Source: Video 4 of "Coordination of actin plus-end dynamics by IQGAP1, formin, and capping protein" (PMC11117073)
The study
The authors mix purified proteins in a cell-free system and use TIRF microscopy to watch how the scaffold protein IQGAP1 affects the assembly of single actin filaments.

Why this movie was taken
It compares three fluorescent SNAP-tagged human IQGAP1 proteins, one per column: full-length IQGAP1 (left); IQGAP1(BAD), full-length with two cysteines changed to alanine (C756A, C781A; middle); and 160-end, which lacks the N-terminal calponin homology domain (right). Each reaction has 1 µM rabbit muscle actin (10% Alexa 647 label, purple) and 75 nM 488-labelled IQGAP1 protein (green). Rows: merge (top), actin (middle), IQGAP1 (bottom). Filaments are loosely anchored to the coverslip. The authors' arrowheads mark absence (purple) or presence (green) of IQGAP1 protein on filament ends or sides. Each column has its own clock: 260-335 s (left), 75-150 s (middle), 155-230 s (right), so each covers 75 s, at 5 s intervals. Scale bars 2 µm.

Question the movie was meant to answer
Where, if anywhere, does each IQGAP1 protein sit on an actin filament, and how does the filament grow meanwhile?

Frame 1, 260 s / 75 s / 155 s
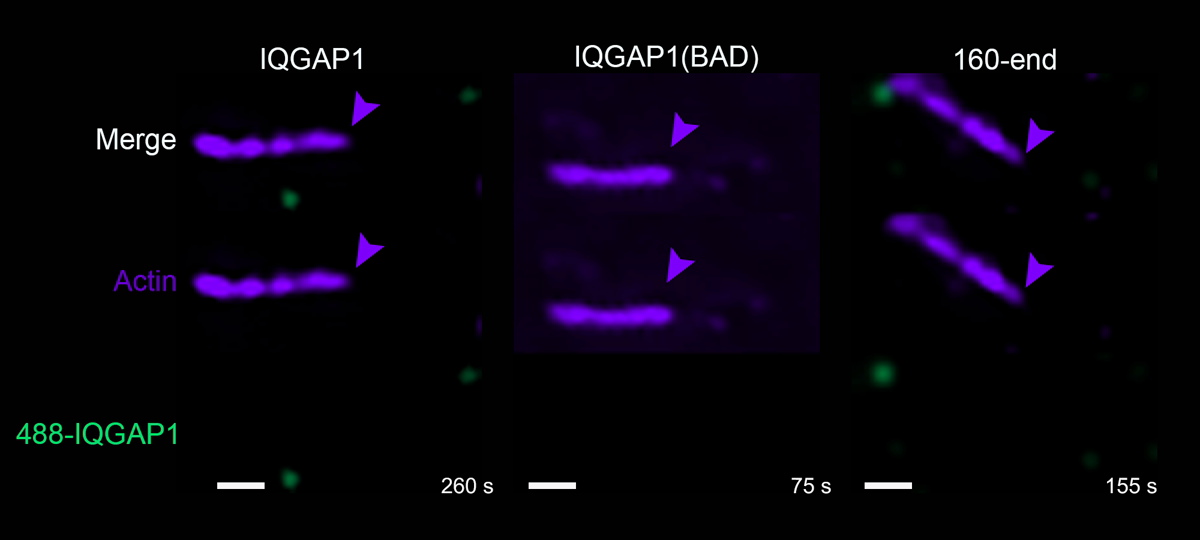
Each reaction contains actin filaments exposed to a pool of monomers. ATP-actin adds mainly at the fast-growing barbed end; from known rates, about 1 µM actin should extend it by roughly 10 subunits, or 25-30 nm, per second, which is near 2 µm over these 75 s if nothing interferes. The 10% labelled subunits are incorporated at random, probably explaining the beaded look of the filaments.

IQGAP1 is a large scaffold with more than one actin contact. In other work, its N-terminal calponin homology domain binds filament sides, while C-terminal regions transiently cap barbed ends and stall growth. The experiment asks which contacts survive two cysteine substitutions (BAD) or loss of the calponin homology domain (160-end), and whether a bound molecule stops elongation.

At the start, the marked end of all three filaments is free of detectable IQGAP1 protein, so these ends should be open to subunit addition. The filaments are already about 5-7 µm long. Full-length IQGAP1 appears only as spots away from actin, probably stuck to the coverslip, and no BAD spots are visible. One 160-end spot lies beside the unmarked end of its filament; a single frame cannot separate binding from chance proximity. Growth cannot yet be judged.

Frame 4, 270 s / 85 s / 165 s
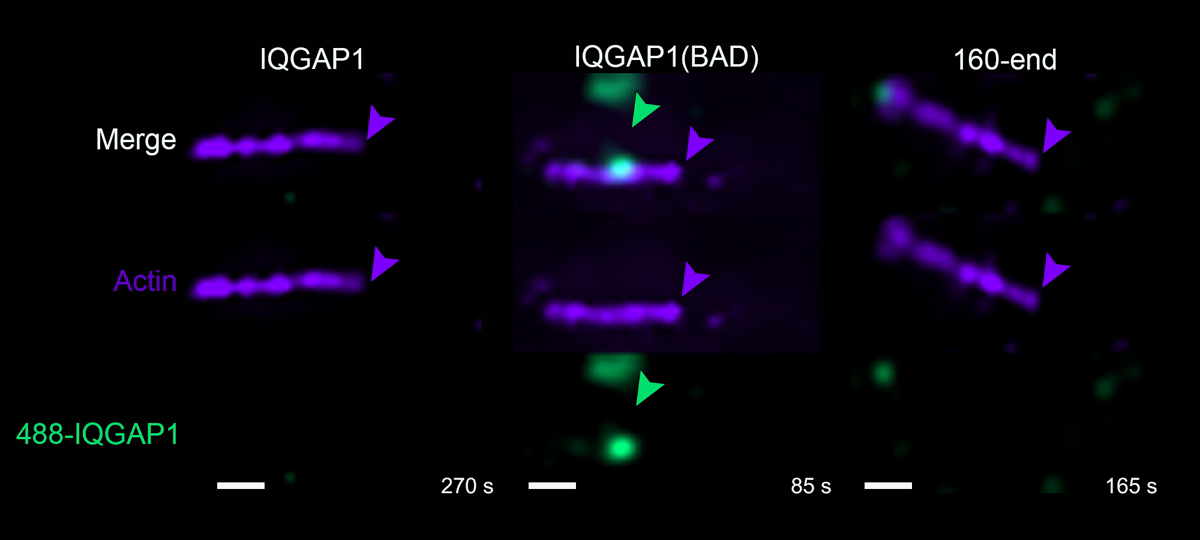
All three filaments keep adding subunits at the marked end, which fits that end being the barbed one and still uncapped. It advances roughly 0.35-0.65 µm past the beaded pattern in 10 s, faster than I predicted, although blur makes so short a measurement rough.

IQGAP1(BAD) has landed on the middle of its filament, as a faint spot at 80 s that is much brighter at 85 s. A very faint second spot is also just visible at 85 s, toward the unmarked end. The two substitutions therefore seem to leave side binding possible, probably through the calponin homology domain. Several molecules could explain the brightening, but a large BAD patch appears off the filament in the same frame, so the signal may have risen everywhere. The tip advances while BAD sits there, as expected if side binding leaves the barbed end open.

The 160-end filament swings through a wide arc and back, so it is only loosely tethered, apparently nearer its marked end. The 160-end spot stayed put while the unmarked end swung away, so that earlier overlap was proximity, not stable binding. No full-length IQGAP1 is on its filament.

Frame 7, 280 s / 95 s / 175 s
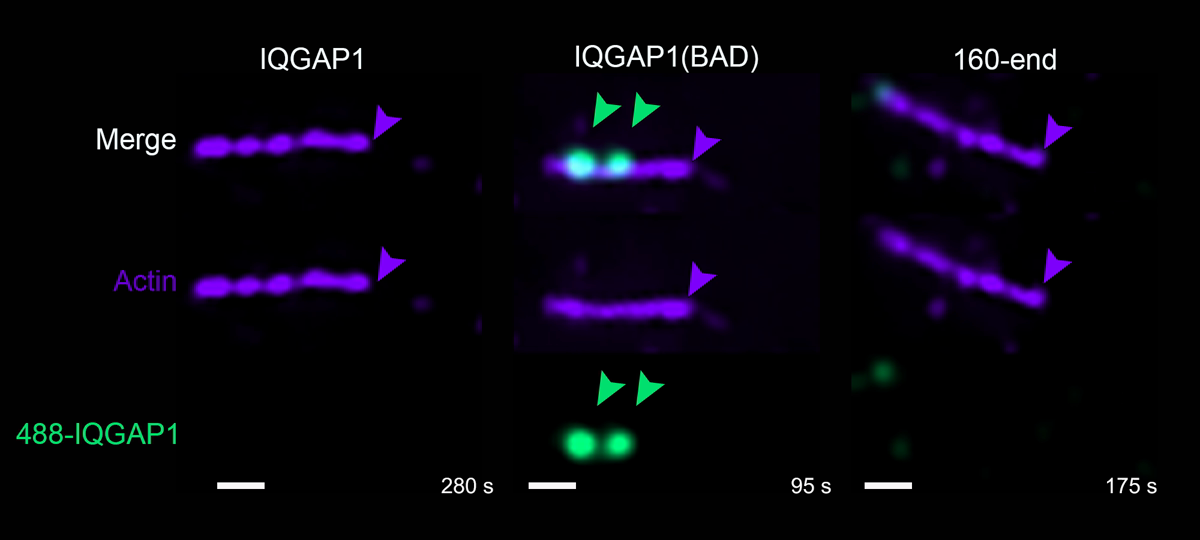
IQGAP1(BAD) now occupies two sites along its filament. The second, about 1.6 µm from the first toward the unmarked end, is strong by 90 s, and both persist at 95 s. Their steady spacing as the filament lengthens shows they do not slide; they are probably attached to fixed subunits, though molecules held on the glass beneath would look the same. Both spots roughly double together at 95 s, which fits a change in the whole image better than simultaneous recruitment. The marked end advances about 0.5 µm in 10 s, so BAD on the side does not stop barbed-end growth.

A faint 160-end signal overlaps the marked end at 170 s and is almost gone by 175 s. It could be a brief end contact or a molecule passing by. That filament gains about 0.2 µm over the 10 s and the full-length one about 0.5 µm, but both gain all of it in the first 5 s and show no advance in the last 5 s, too short to call a pause.

Full-length IQGAP1 stays beside its filament without touching it. Its spot at 270 and 275 s lies close to one seen at 260 s, which supports a coverslip site where the protein sticks or repeatedly lands.

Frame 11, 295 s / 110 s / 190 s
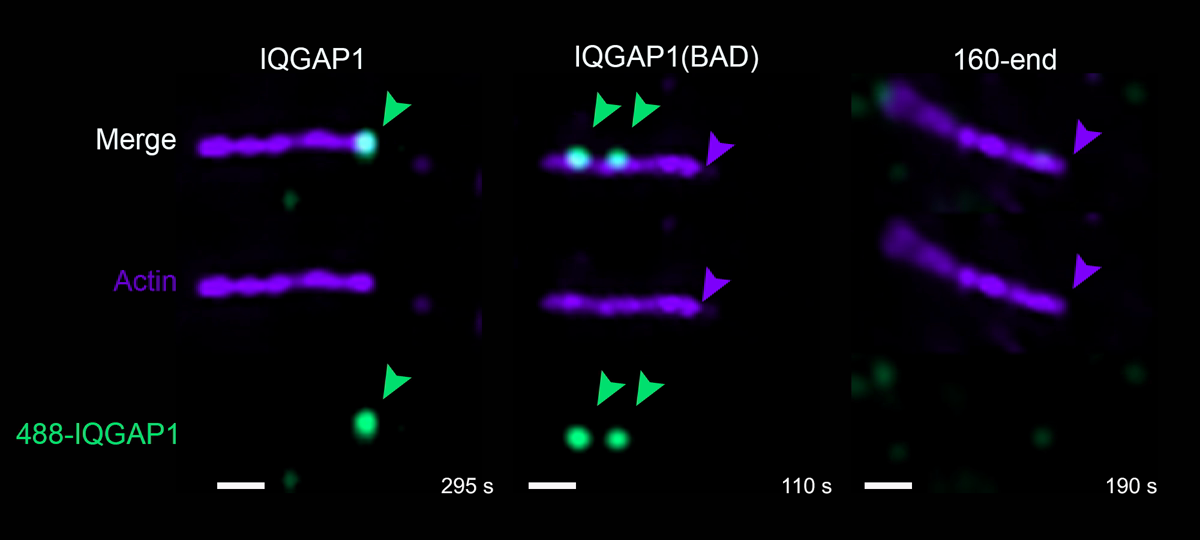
Full-length IQGAP1 now overlaps the marked end of its filament, and growth there is nearly stopped. The protein appears at 285 s and stays through 295 s, while the tip gains only about 0.2 µm in 15 s; a free end at the rate I predicted should gain about 0.4 µm, and this tip grew faster than that before 275 s. This fits transient capping, probably through C-terminal contacts, since the C-terminal half of IQGAP1 caps barbed ends in other work (PMC3296274). But the tip had already stopped advancing at 280 s, before any protein was visible, so arrival did not start the stall. An unlabelled IQGAP1 or surface contact might have.

The 160-end protein also overlaps the marked end, at 180 and 185 s, so end contact does not appear to need the calponin homology domain. Growth does not stop: the tip gains about 0.25 µm per 5 s, no less than in the preceding 10 s, then about 0.4 µm by 190 s, when only a faint signal remains behind the tip. This protein is at most a weak or incomplete cap here. The spot keeps its place as the tip advances, so a molecule on the glass in the filament's path is also possible.

IQGAP1(BAD) keeps both side positions while its free tip gains roughly 0.4 µm.

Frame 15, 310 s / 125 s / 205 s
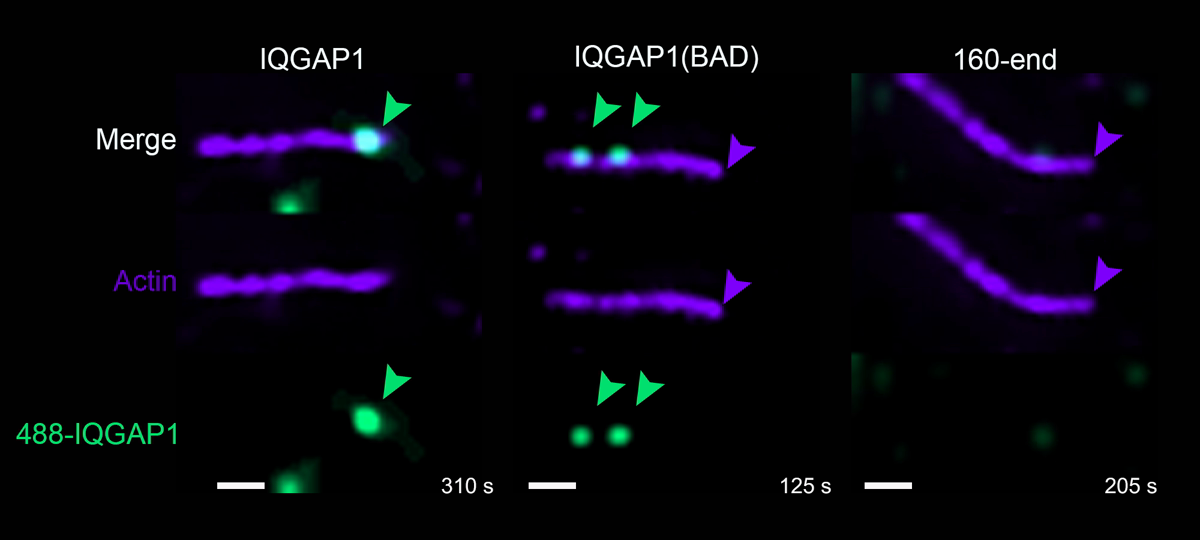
Full-length IQGAP1's filament grows again. The marked end lengthens about 0.6 µm in 15 s, while the IQGAP1 signal keeps its position on the beaded pattern and is left behind the tip. Growth resumes by 300 s, when that signal is dim; it is bright again at 305 and 310 s. A spot away from the filament also brightens at 305-310 s, so the recovery may not mean new molecules. One molecule may have released the barbed end and stayed bound to the side, or left and been replaced; side binding close to the tip, or attachment to the glass there, from the outset is also possible. The resumption supports a transient cap, but does not prove it.

IQGAP1(BAD) stays at both side sites as its bare tip gains another 0.9 µm or so, its fastest growth yet.

The 160-end filament bends strongly yet extends roughly 1.2 µm. A faint 160-end signal overlaps its end again at 200 s and is gone from the end at 205 s, with no visible loss of growth, so any contact is brief and does not block subunit addition. The faint spot behind the tip at 205 s matches the 190 s position both on the coverslip and along the filament, so side binding remains unproven.

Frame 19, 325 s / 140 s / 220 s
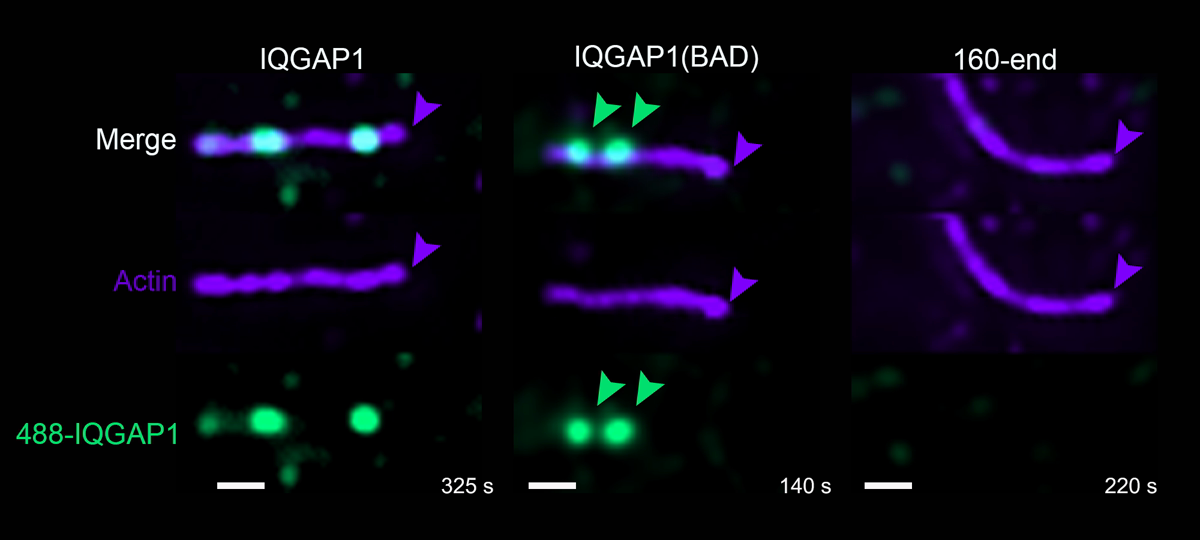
Full-length IQGAP1 now lies along the side of its filament while the barbed end adds about 0.8 µm in 15 s, roughly twice the rate I predicted for a free end. The signal left behind keeps its place along the actin and is now well over 1 µm from the tip, so it is clearly not at the end; it is probably side-bound, though attachment to the glass there is not excluded. At 325 s a second strong IQGAP1 spot appears mid-filament and a weaker one near the unmarked end. These may be new arrivals, but only one frame shows them, and off-filament background also rises.

IQGAP1(BAD) still holds both sites; its brightening at 140 s comes with a background halo, so it need not mean more molecules. Its tip slows to about 0.3-0.4 µm in 15 s, close to the rate I predicted for a free end, so this need not be inhibition. A very faint BAD signal overlaps the tip at 140 s only, but similar patches lie off the actin in that frame, and growth had slowed by 130 s.

The 160-end filament grows roughly 1 µm with a bare tip. The faint side spot persists at 210 s; at 215 s a spot lies about 0.8 µm away, off the actin, and is almost gone by 220 s. This is no secure side binding.

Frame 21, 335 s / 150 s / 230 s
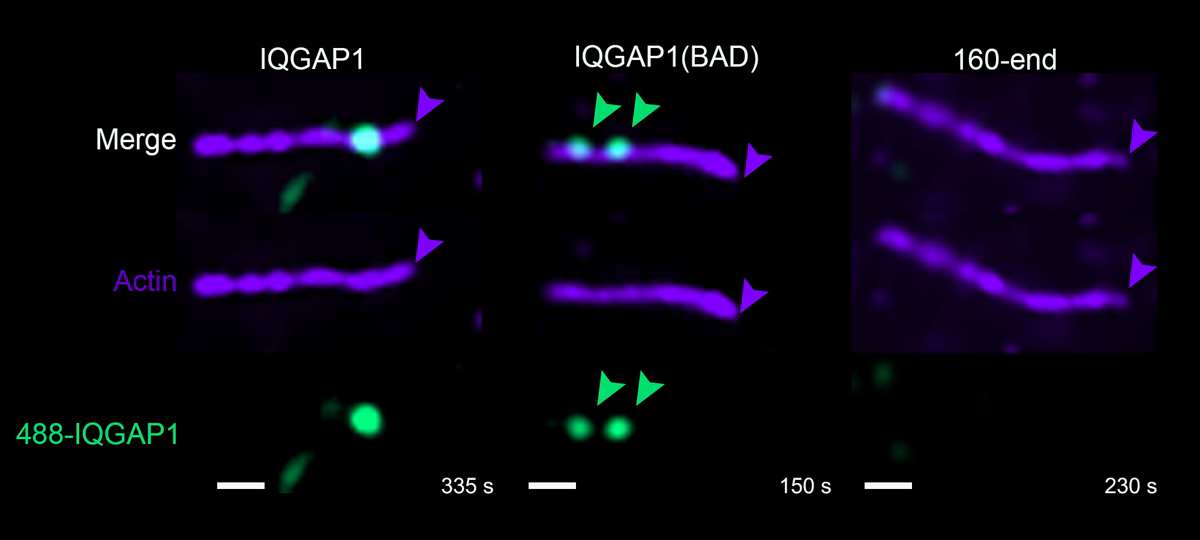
All three barbed ends finish the movie bare and growing, by about 0.4 µm (full-length), 0.4 µm (BAD) and 0.5 µm (160-end) in 10 s. BAD's tip therefore never stopped, and BAD's two side sites persist throughout.

Full-length IQGAP1 shows two kinds of side contact. The signal left behind by the growing end still holds its place on the actin, now nearly 2 µm from the tip. The other contacts are short: the spot near the unmarked end is gone by 330 s, and the mid-filament spot shrinks and is lost by 335 s.

The 160-end filament swings back so that its unmarked end overlaps a faint spot already there at 220 s, again probably proximity rather than binding.

Together, full-length IQGAP1 reaches end and side, BAD persistently only the side, and 160-end mainly the end, briefly. Only the full-length contact coincides with a stall, and that stall began first. The pattern fits side binding through the calponin homology domain and separate C-terminal end contacts disrupted in BAD, though one filament per protein cannot establish it.

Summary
Actin subunits join the barbed end of each filament, while bound IQGAP1 can sit at that end or along the side. All three barbed ends started bare and growing. The full-length filament stopped advancing after 275 s; IQGAP1 appeared at its barbed end at 285 s, and the tip had gained only about 0.1 µm between 275 and 295 s. From 300 s growth resumed, and the IQGAP1 signal was left on the side, nearly 2 µm behind the tip by 335 s. Other full-length side contacts, such as those at 325 s, were brief.

IQGAP1(BAD) was on the side by 80-85 s and strongly at a second site by 90 s. Both sites lasted to 150 s while the tip kept growing, more slowly after 125 s. The 160-end protein overlapped the barbed end at 180-185 s, with fainter overlaps at 170 and 200 s, and growth continued. Net growth over 75 s was nearly 3 µm for full-length and BAD and roughly 4.5 µm for 160-end.

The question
The movie answers this partly. Full-length IQGAP1 occupies the barbed end with growth nearly stopped (285-295 s), then the side with growth continuing (310-335 s). BAD persists only on the side, and elongation continues (90-150 s); this is the clearest result. The 160-end protein overlaps the end briefly (180-185 s) without stopping growth, and shows no secure side binding; its faint signals are the weakest evidence. This fits calponin homology domain side binding and separate end contacts lost in BAD. However, there is one filament per protein, the full-length stall began before IQGAP1 was visible, a filament without IQGAP1 in this study also shows short slow spells, and missing contacts could be chance. Spot brightness rises and falls across whole frames, so it does not count molecules.

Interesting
1. Full-length IQGAP1 stays in place after growth resumes (300-335 s). One molecule may release the end while its calponin homology domain holds the side, remaining ready to crosslink. Replacement, side binding from the outset or attachment to the glass is possible, so confidence is low to moderate. Test with single-molecule bleaching steps and faster imaging.

2. BAD holds two sites for about a minute, whereas some full-length side contacts last only seconds. The substitutions might strengthen side binding, or these spots might be clusters or stuck to the glass. Confidence is low. Compare dwell times and molecule numbers across many filaments, varying the surface passivation.

3. By 335 s the full-length filament bends near its persistent IQGAP1 spot, with the newly grown segment angled away. IQGAP1 might pin the filament to the coverslip or locally bend it; in other work a membrane-tethered N-terminal fragment of human IQGAP1 curves actin filaments (PMC8315802). Thermal motion around an existing tether is equally plausible, and the BAD filament bends well away from its BAD spots. Confidence is low. Map bends against spots under flow, with surface-tether positions labelled.

